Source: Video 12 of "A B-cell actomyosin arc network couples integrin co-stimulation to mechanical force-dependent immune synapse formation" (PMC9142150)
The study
The authors use super-resolution imaging of mouse B cells on antigen-coated glass or on planar lipid bilayers (PLBs), with or without the integrin ligand ICAM-1, to study actin and myosin 2A (M2A) at the contact face, the immune synapse.

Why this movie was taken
It belongs to the part on germinal center (GC) B cells, which were sorted from immunized GFP-M2A knockin mice, so that endogenous M2A carries GFP. One living GC B cell is filmed on a PLB carrying mobile fluorescent anti-Ig antibodies, which act as surrogate antigen (magenta). Green is taken to be GFP-M2A; the caption does not name it. The related figure legend says the bilayer also held ICAM-1; the movie caption does not mention it. Single merged panel, TIRF-SIM, so only the contact plane is seen. One image every 5 s for 300 s; the printed clock runs 00:00 to 05:00 (min:s). Scale bar 3 µm. No drug is mentioned.

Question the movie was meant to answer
How are M2A and antigen distributed across the contact of this GC B cell, relative to each other, and does either change over 5 min?

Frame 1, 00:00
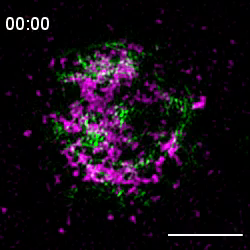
This is the contact face of a living germinal center B cell, where B-cell receptors bind mobile anti-Ig in the bilayer and gather it into microclusters. Beneath that membrane, M2A assembles into short bipolar filaments that pull on actin. In naive B cells on bilayers with ICAM-1, actomyosin arcs form a ring inside the cell edge and sweep antigen clusters into one central cluster. GC B cells, in other work, tend to hold antigen in scattered or peripheral clusters and pull on it strongly. The movie asks which arrangement this cell's myosin and antigen adopt, and whether it lasts.

At the start, the cell has already bound plenty of antigen but has not centralized it. Antigen forms a ragged network of clusters across a contact about 6 µm wide, dense on one side and along parts of the margin, with an antigen-poor area off-centre. M2A is equally patchy: thin curved strands trace parts of the rim, suggesting fragments of arcs, while bright groups of puncta sit well inside. It partly overlaps antigen and elsewhere lies beside it, with no complete myosin ring. Actin is unlabelled, so arcs are inferred, and one frame cannot tell whether this is an immature synapse or a stable GC pattern.

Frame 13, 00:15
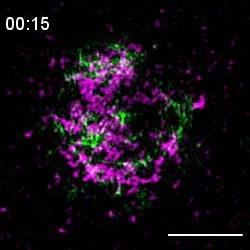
The cell is remodelling its myosin filaments while its antigen stays put. The larger antigen clusters, including the dense region and those along the margin, keep their places and shapes over 15 s, and none moves clearly toward the antigen-poor area. M2A keeps the same general territories but rearranges within them. The smooth strand along one rim becomes more beaded, while strands at the rim beside the antigen-poor area persist in altered form. Inside, one group tightens into a compact spot, and the other briefly resolves into short, roughly parallel rods before blurring together again.

Such changes probably reflect filaments assembling, disassembling and sliding on actin, though movement in and out of the thin TIRF layer could contribute. Most strands can still be recognised from image to image, so this is not wholesale turnover. Local pulling on antigen remains possible, since force need not displace a cluster. Fifteen seconds is too short to rule out slow centralization, but there is no rapid inward sweep.

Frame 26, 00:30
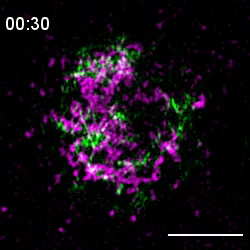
The cell keeps remodelling its myosin over an antigen network that still does not move inward. M2A gathers at the rim beside the antigen-poor area, where loose strands give way to a short, bright rod by 00:25 that persists at 00:30. Meanwhile the compact interior spot at the opposite edge of that area loosens and weakens. The other interior group again resolves into side-by-side rods without leaving its site, and thin M2A strands appear across and between neighbouring antigen clusters.

The rods could be bipolar filaments aligning into small stacks on shared actin bundles, as M2A does in other cells, but single filaments cannot be identified here. The strands are placed where they could pull between clusters, yet the antigen outlines barely change, so any force is either balanced or too weak to displace them. Myosin-rich sites therefore outlast the structures within them, with no sign yet of a closed ring.

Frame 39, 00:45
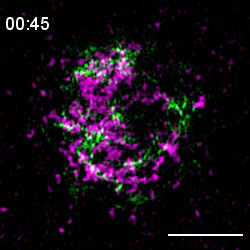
The cell joins its M2A into a long, beaded arc along the lower side of the antigen-poor area, while the antigen network again largely holds its position. The curved row beside the lower cluster extends to the side cluster and, by 00:40-00:45, continues past it up the rim, about 3.7 µm in all. On the lower flank opposite, loose parallel strands condense into one beaded line. At the rim, the bright rod loosens by 00:35 into a branched web that persists to 00:45. The compact interior spot remains, and the large interior group breaks into finer puncta.

The arc probably reflects filaments loaded end to end on circumferential actin, with the outer part drifting slightly inward to meet the lower row. The web suggests bundles of differing orientation. Together these make a partial ring around the lower half of the contact, still open above. The thin antigen limb near the lower row becomes interrupted, perhaps from local pulling or cluster rearrangement. Antigen shows no net movement into the antigen-poor area.

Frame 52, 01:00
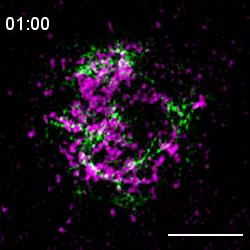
The cell splits its long lower arc. By 00:55 M2A is interrupted between the side cluster and the rim web, leaving a link about 1.5 µm long from the lower antigen cluster to the side one. This link resolves into two thin, beaded strands about 0.3 µm apart that still fork from the lower cluster at 01:00. The outer one lies about 0.1 µm farther in than at 00:40, so it is drifting toward the cell's centre. The beading fits bipolar filaments lined up end to end on actin bundles, which would let them contract along their length, but actin is unseen. On the lower flank opposite, the curved M2A line overlapping antigen sharpens by 00:50-00:55 and stays continuous to 01:00.

Elsewhere M2A loosens: the rim web becomes more punctate, and the large interior group thins by 01:00. The antigen clusters at the ends of the link are not visibly drawn together or inward, so any tension is resisted, or the strands slip past antigen.

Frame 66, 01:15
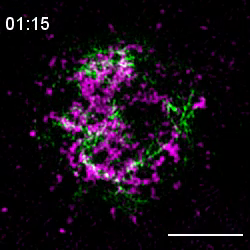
The cell keeps its two-strand myosin link across the lower edge of the antigen-poor area. The inner strand becomes more beaded from 01:05 and the outer one grows thinner and patchier by 01:15, but both can still be traced toward the side antigen cluster. M2A has therefore spanned this gap for about 35 s, yet the clusters at its two ends have not visibly come closer. The strands may be under little tension, or antigen held by receptors and the cortex may resist it; the movie does not measure force.

At the rim, M2A that had become punctate realigns. A short rod persists beside the end of the antigen chain, and farther out the strands join by 01:15 into a forked array whose arms point outward, one running beside the outlying antigen cluster. This probably reflects filaments on radially oriented actin bundles, unlike a circumferential arc. The main antigen clusters still show no net inward movement.

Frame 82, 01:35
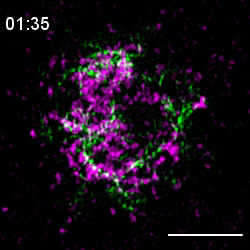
The cell is drawing its rim myosin together and inward. At the rim, the open forked array closes by 01:25 into a compact Y that lasts to 01:35: one arm reaches the outlying antigen cluster, the other runs toward the end of the antigen chain, replacing the short rod, and the stem points to the side cluster. The outer strands beside the stem have shifted about 0.2 µm inward. Myosin filaments sliding actin bundles into a shared node could produce this, as could new filaments assembling on its inner side. The outlying cluster stays put, so any pull on it is resisted or too weak.

The link across the lower edge has now lasted about 55 s. Its beads come and go, but its two strands remain and drift slowly inward, as expected if filaments exchange on longer-lived, unseen actin. With the curved M2A line on the lower flank, it makes a broken partial arc, but still no closed ring, and the main antigen clusters show no net inward movement.

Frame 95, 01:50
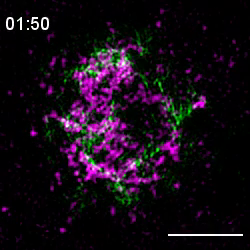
The cell is spreading its rim myosin back into a fan while M2A strands appear along the previously sparse upper side of the antigen-poor area. The Y keeps its form to 01:45, then by 01:50 several thin, near-parallel strands fill the space between its arms, still converging on the same node. The stem below it has moved a further 0.2 µm inward, while the outlying antigen cluster at the arm's tip stays in place. This suggests several actin bundles meeting there and drifting inward, with myosin loading onto different ones over time.

Between the dense antigen region and the antigen chain, short rods make two broken, slanting strands by 01:50. Fine M2A spikes also point outward beyond the dense region, probably on radial actin at the edge. The lower link, now about 70 s old, thins again into beads. Below the chain's end, antigen has risen to nearly twice its level at 00:45, before M2A there has clearly risen, so receptors may be gathering antigen at this spot first. The main antigen clusters still show no net inward movement.

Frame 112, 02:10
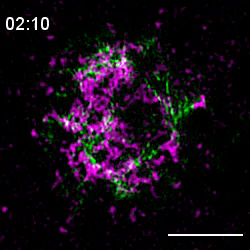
The cell is aligning M2A along the upper side of the antigen-poor area, bringing it closer to a partial arc. The two broken strands there shift into short, angled rods, paired in a V at 02:00 and more numerous by 02:05. By 02:10 a thin, beaded line runs past the end of the antigen chain to the fan's node, and patchier M2A continues to the side cluster, about 2.5 µm in all. Filaments probably loaded onto actin bundles already converging there, although bundles could also have swung into line. A single frame cannot show whether this line will last.

The fan and its arm to the outlying antigen cluster persist. The lower link, now about 90 s old, is a row of short rods that has edged slightly inward since it formed, while the curved line on the lower flank fragments. The antigen chain thins and shifts by about 0.1 µm or less, possibly through local pulling or cluster rearrangement, but the main clusters still do not move inward, and no ring closes.

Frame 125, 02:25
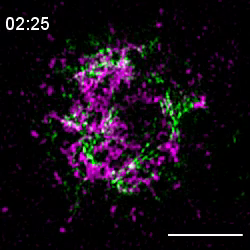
The cell loses the outer half of its new upper arc while rebuilding the lower one. The beaded line past the end of the antigen chain is still clear at 02:15, but by 02:20 its outer part is reduced to puncta. M2A remains as short, near-parallel rods at the chain's end, feeding through the fan's node into a stem that reaches the side cluster. Filaments probably disassembled or left the outer bundles while the track near the node stayed loaded.

The lower link, now about 105 s old, loosens into a clump of puncta at 02:15, then realigns by 02:25 into two beaded strands diverging from the lower cluster. M2A overlaps antigen strongly there and continues beyond it, in a line about 2 µm long. Recovery of two strands close to their earlier positions supports filament exchange on longer-lived actin tracks.

The antigen chain fragments and flattens, perhaps by local pulling or cluster rearrangement. The outlying, side and lower clusters hold their places, and the myosin ring remains open.

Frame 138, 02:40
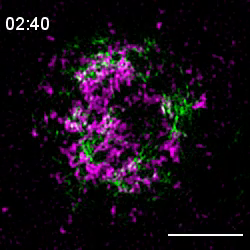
The cell is concentrating M2A in the rim fan while keeping a fainter link across the lower edge. Between the arms of the fan, M2A fills in as several near-parallel strands by 02:35, and by 02:40 these merge into a dense mesh that still drains into the stem toward the side cluster. More filaments probably loaded onto actin bundles already meeting there, or the bundles drew closer together; the fixed outlying cluster gives no sign that such contraction pulled antigen in. The short rods at the end of the antigen chain persist and overlap antigen, which has by now more than doubled there since 00:45. This is one place where myosin could act on antigen directly.

The lower link, now about 120 s old, is dimmer but keeps its near-parallel strands, about 0.3 µm apart. The interior M2A group also holds its site. The main antigen clusters remain uncentralized, and the myosin ring is still open.

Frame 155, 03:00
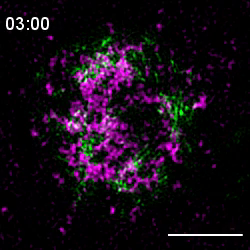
The cell is loading M2A along its sparse outer margin while loosening the rim fan. At 02:50 a thin, curved strand nearly 2 µm long runs from beyond the dense antigen region toward the fan, the most arc-like structure yet on that side. By 02:55-03:00 it has broken into short, slanting segments, which lie slightly farther in, together with others nearer the dense region. Filaments probably loaded along an actin bundle near the edge that is moving inward, though assembly of new segments on its inner side would look similar.

In the fan, the dense mesh opens into separate puncta and short rods, and the bright rods at the end of the antigen chain fade from 02:45, although M2A still overlaps antigen there. The lower link, now about 140 s old, shows clear near-parallel strands through 02:55, then fades. The side antigen cluster changes outline, but neither it nor the outlying cluster moves inward. Myosin thus rearranges locally without closing a ring or centralizing antigen.

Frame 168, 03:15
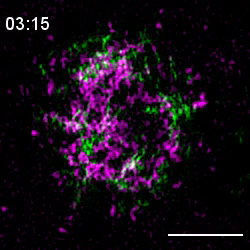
The cell briefly assembles M2A inside the margin of its antigen-poor area, a site that was nearly empty at 03:00. A bright, curved rod about 0.6 µm long appears by 03:05 below the antigen chain, splits into spots by 03:10 and becomes a loose row of puncta by 03:15. Its length would fit a couple of bipolar filaments end to end, or a small stack, probably assembled on actin reaching inward from the fan, although entry from above the TIRF layer could look similar. The adjacent antigen chain is not drawn inward with it.

Along the sparse upper margin, thin slanting M2A strands persist and edge inward, consistent with slow centripetal movement of the actin that carries them. The fan's near-parallel rods, clear at 03:05, loosen into clumps. The lower link, now about 155 s old, keeps its parallel strands at 03:05, then shortens as M2A concentrates over the lower antigen cluster. Outside the dense antigen region, M2A forms a patchy, curved band about 1.5 µm long by 03:15, another partial arc. The ring stays open and antigen uncentralized.

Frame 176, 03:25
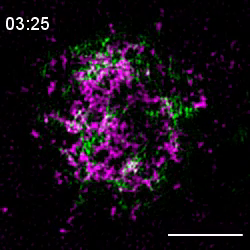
The cell is slowly losing the M2A it had assembled inside the antigen-poor area while it reorders the rim fan. The loose row below the antigen chain dims from 03:20, but a compact spot and a few puncta are still clear at 03:25, so this assembly has lasted at least 20 s. Filaments are probably disassembling or leaving the TIRF layer. The neighbouring antigen chain stays in place, so this loading left no visible displacement.

In the fan, clumped M2A resolves by 03:25 into a row of short rods running from the node toward the outlying antigen cluster, roughly 0.2 µm apart. This is shorter than a bipolar filament, so it could reflect filaments side by side on neighbouring actin bundles, but it lies close enough to the resolution limit for SIM reconstruction to exaggerate the regularity.

The curved band outside the dense antigen region loosens into puncta, another short-lived partial arc. M2A still overlaps the lower antigen cluster, but its strands toward the side cluster are faint. The main antigen clusters remain uncentralized.

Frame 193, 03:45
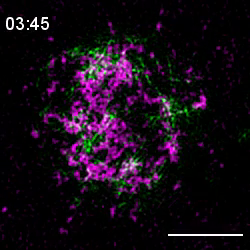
The cell is shifting M2A from the compact rods of the rim fan onto longer, thinner strands that follow the contact's edge. The row of rods pointing to the outlying antigen cluster clumps by 03:35, then by 03:40 thins into a fine, branching web. Meanwhile, puncta beside the dense antigen region align by 03:40 into a beaded, slanting strand about 1.2 µm long that persists to 03:45. A fainter strand lies outside it, about 0.2 µm farther in than at 03:10. Outside the dense region, a thin arc also begins to reform at 03:40. Filaments probably loaded onto circumferential actin bundles, the outer of which continue to move inward.

The M2A below the antigen chain fades to about half by 03:40 but does not vanish, leaving fine strands by 03:45. The bright assembly therefore lasted about 35 s. M2A still overlaps the lower antigen cluster. The outlying, side and lower clusters hold their places while these strands move past the contact's edge, and antigen remains uncentralized.

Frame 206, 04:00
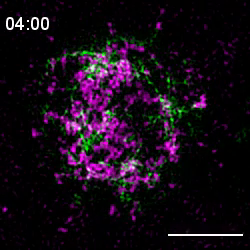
The cell is extending M2A around more of its contact edge. Outside the dense antigen region, the arc that began at 03:40 fills in from 03:50 into a curved, nearly continuous strand about 1.5 µm long, clear at 03:55 and still present at 04:00. Repeated assembly at this margin suggests that filaments reload onto a lasting circumferential actin bundle, although a new bundle could have formed.

Between the dense region and the fan, the slanting strand becomes a row of short rods ending at the node. From there M2A runs down to the side cluster by 03:55 as a pair of beaded lines, slightly inside their earlier position. Strands reaching inward from the lower cluster give way to one curved strand about 0.8 µm long at 03:55, mostly faded by 04:00.

The upper and side pieces now join at the node into one beaded border. It resembles part of an actomyosin ring, but gaps remain elsewhere, and the antigen clusters beside it neither move inward nor merge.

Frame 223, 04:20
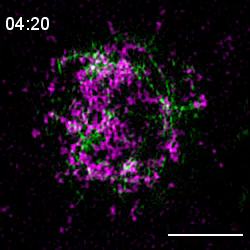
The cell brings a second myosin strand inward beside the first, giving two tracks along the upper side of the antigen-poor area. By 04:15 one beaded strand runs from the dense antigen region to the fan's node. The other, about 0.5 µm outside it, is the strand that has been moving in from the margin, at about 6 nm/s since 03:10. Both remain at 04:20, each about 1.5 µm long. With the paired lines down to the side cluster and a thin curved line along the lower margin, M2A borders most of a contact zone about 4 µm across at 04:15. The far side has only interior patches, so this is not a closed ring.

M2A also lines up by 04:10 in a beaded arm reaching the outlying antigen cluster, which does not approach the node. A faint M2A strand crosses the antigen-poor area from the node, though SIM processing could exaggerate it.

Outside the dense region, the arc's far end fades by 04:20 while the part nearer that region persists. The main antigen clusters stay where they are as the outer strand moves in, so the strand may slip past antigen or meet too little of it. Antigen stays uncentralized.

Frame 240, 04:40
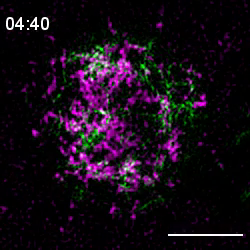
The cell keeps its two upper M2A tracks while adding myosin to the rim fan. At 04:25 the strands run nearly parallel past the node, and M2A continues down to the side cluster, together over 2 µm. Both become more beaded by 04:30 but remain traceable to 04:40, and the outer one creeps slightly closer to the inner. Meanwhile, the single arm to the outlying cluster gives way to short side-by-side rods by 04:35, then to a branched mesh with a spur toward smaller peripheral clusters. Filaments probably loaded onto radial or branching actin there while the circumferential bundles kept theirs.

The outlying cluster flattens slightly but stays put, despite M2A reaching it. A strand about 1 µm long appears beyond the lower antigen margin at 04:40, too new to judge. The interior M2A groups keep their sites, antigen remains uncentralized, and the ring is still open.

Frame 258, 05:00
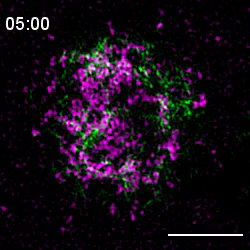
The cell ends the movie with M2A still at its established sites, without a closed myosin ring or centralized antigen. Along the upper tracks, M2A becomes more beaded, with short bright rods by 04:50, but the outer strand is still traceable to the node at 05:00. The rim mesh becomes clumps beside the outlying cluster. M2A at the end of the antigen chain still overlaps antigen, so some myosin sits where it could pull on it directly. A short interior rod beside the antigen-poor area lasts to 04:55, then fades, and the strand beyond the lower margin remains only faintly.

Over 5 min, the fine M2A pattern loses about half its similarity in 30-40 s, yet several strands persist for a minute or more while drifting inward at roughly 2-6 nm/s. The main antigen clusters shift by less than 0.1 µm. Myosin thus moves centripetally without carrying most antigen with it, leaving a lasting dispersed pattern in this one cell. The movie cannot exclude slower gathering, or show whether the myosin pulls on antigen.

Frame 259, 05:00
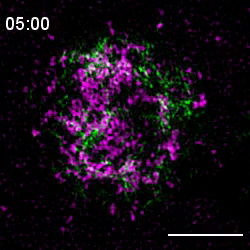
The cell shows no further change here: the clock still reads 05:00, and every M2A punctum and antigen cluster is exactly where it was. Because M2A structures have been rearranging between images only 5 s apart, a perfect match means this is the same moment repeated, not myosin that has stopped turning over.

The final state therefore stands as described. Antigen remains in scattered clusters around an antigen-poor area, and M2A lies partly over them and partly beside them in patches and broken strands, with neither a closed ring nor a central antigen cluster. This image adds no evidence about whether the pattern would last beyond 5 min.

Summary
In this GC B cell, receptors hold surrogate antigen in clusters while M2A assembles beneath the membrane into filaments that can pull on actin, which is unlabelled here. At 00:00 antigen already forms a ragged network about 6 µm across, around an antigen-poor area. Over 5 min the dense region and the outlying, side and lower clusters shift by less than 0.1 µm, though thinner limbs thin, break or grow.

M2A is more dynamic. Puncta, short rods and beaded strands lose about half their fine pattern in 30-40 s. Some strands nevertheless last a minute or more and drift inward at roughly 2-6 nm/s. A two-strand link across the lower edge lasts from about 00:40 to 03:00. An arc about 3.7 µm long follows the lower and side margin at 00:40-00:50. At the rim, M2A cycles between Y, fan, mesh and clumps, and one outer strand moves in by about 0.6 µm between 03:10 and 05:00. By 04:15, M2A borders most of a zone about 4 µm across. This probably reflects filament exchange on longer-lived, inward-moving actin, although exchange with cytoplasm above the TIRF layer could contribute.

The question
The movie answers partly. M2A forms partial arcs around the contact plus interior groups, and antigen lies scattered in clusters. The two overlap more than chance placement would give (pixel correlation about 0.38, falling to 0.17 when M2A is shifted by 0.5 µm), notably over the lower cluster and at the end of the antigen chain. Elsewhere M2A lies beside or between clusters, as in the rim fan. This degree of overlap hardly changes over 5 min. M2A moves slowly inward, but most antigen does not, and 05:00 shows neither a closed myosin ring nor a central antigen cluster.

This is one cell, already in contact when filming began. Slower centralization, force on antigen and the behaviour of GC cells generally remain open.

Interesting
1. M2A strands drift inward while the main antigen clusters stay put. In T cells, such arcs sweep receptor clusters inward (PMC5560663). Here the strands may slip past antigen, or the clusters may be held. I am confident of the drift, but not of the cause. Imaging F-actin, M2A and single antigens together, with and without M2 inhibition, would test it.

2. Antigen at the chain's end grows along the side of the antigen-poor area, rising from about 01:00 and nearly tripling by 02:45. M2A there rises mainly after 01:50, so antigen may come first and recruit myosin, although nearby M2A could have delivered it. The order is fairly clear at this one site; the cause is not. Acute M2 inhibition while tracking antigen would help.

3. Some antigen spots well outside the cell stay fixed for 5 min, while a small one just beyond the lower margin slides about 0.3 µm toward the cell. Part of the bilayer antigen may be immobile, so the outlying cluster's stability may reflect the bilayer rather than the cell. I am moderately sure. FRAP and tracking of cell-free antigen would test it.

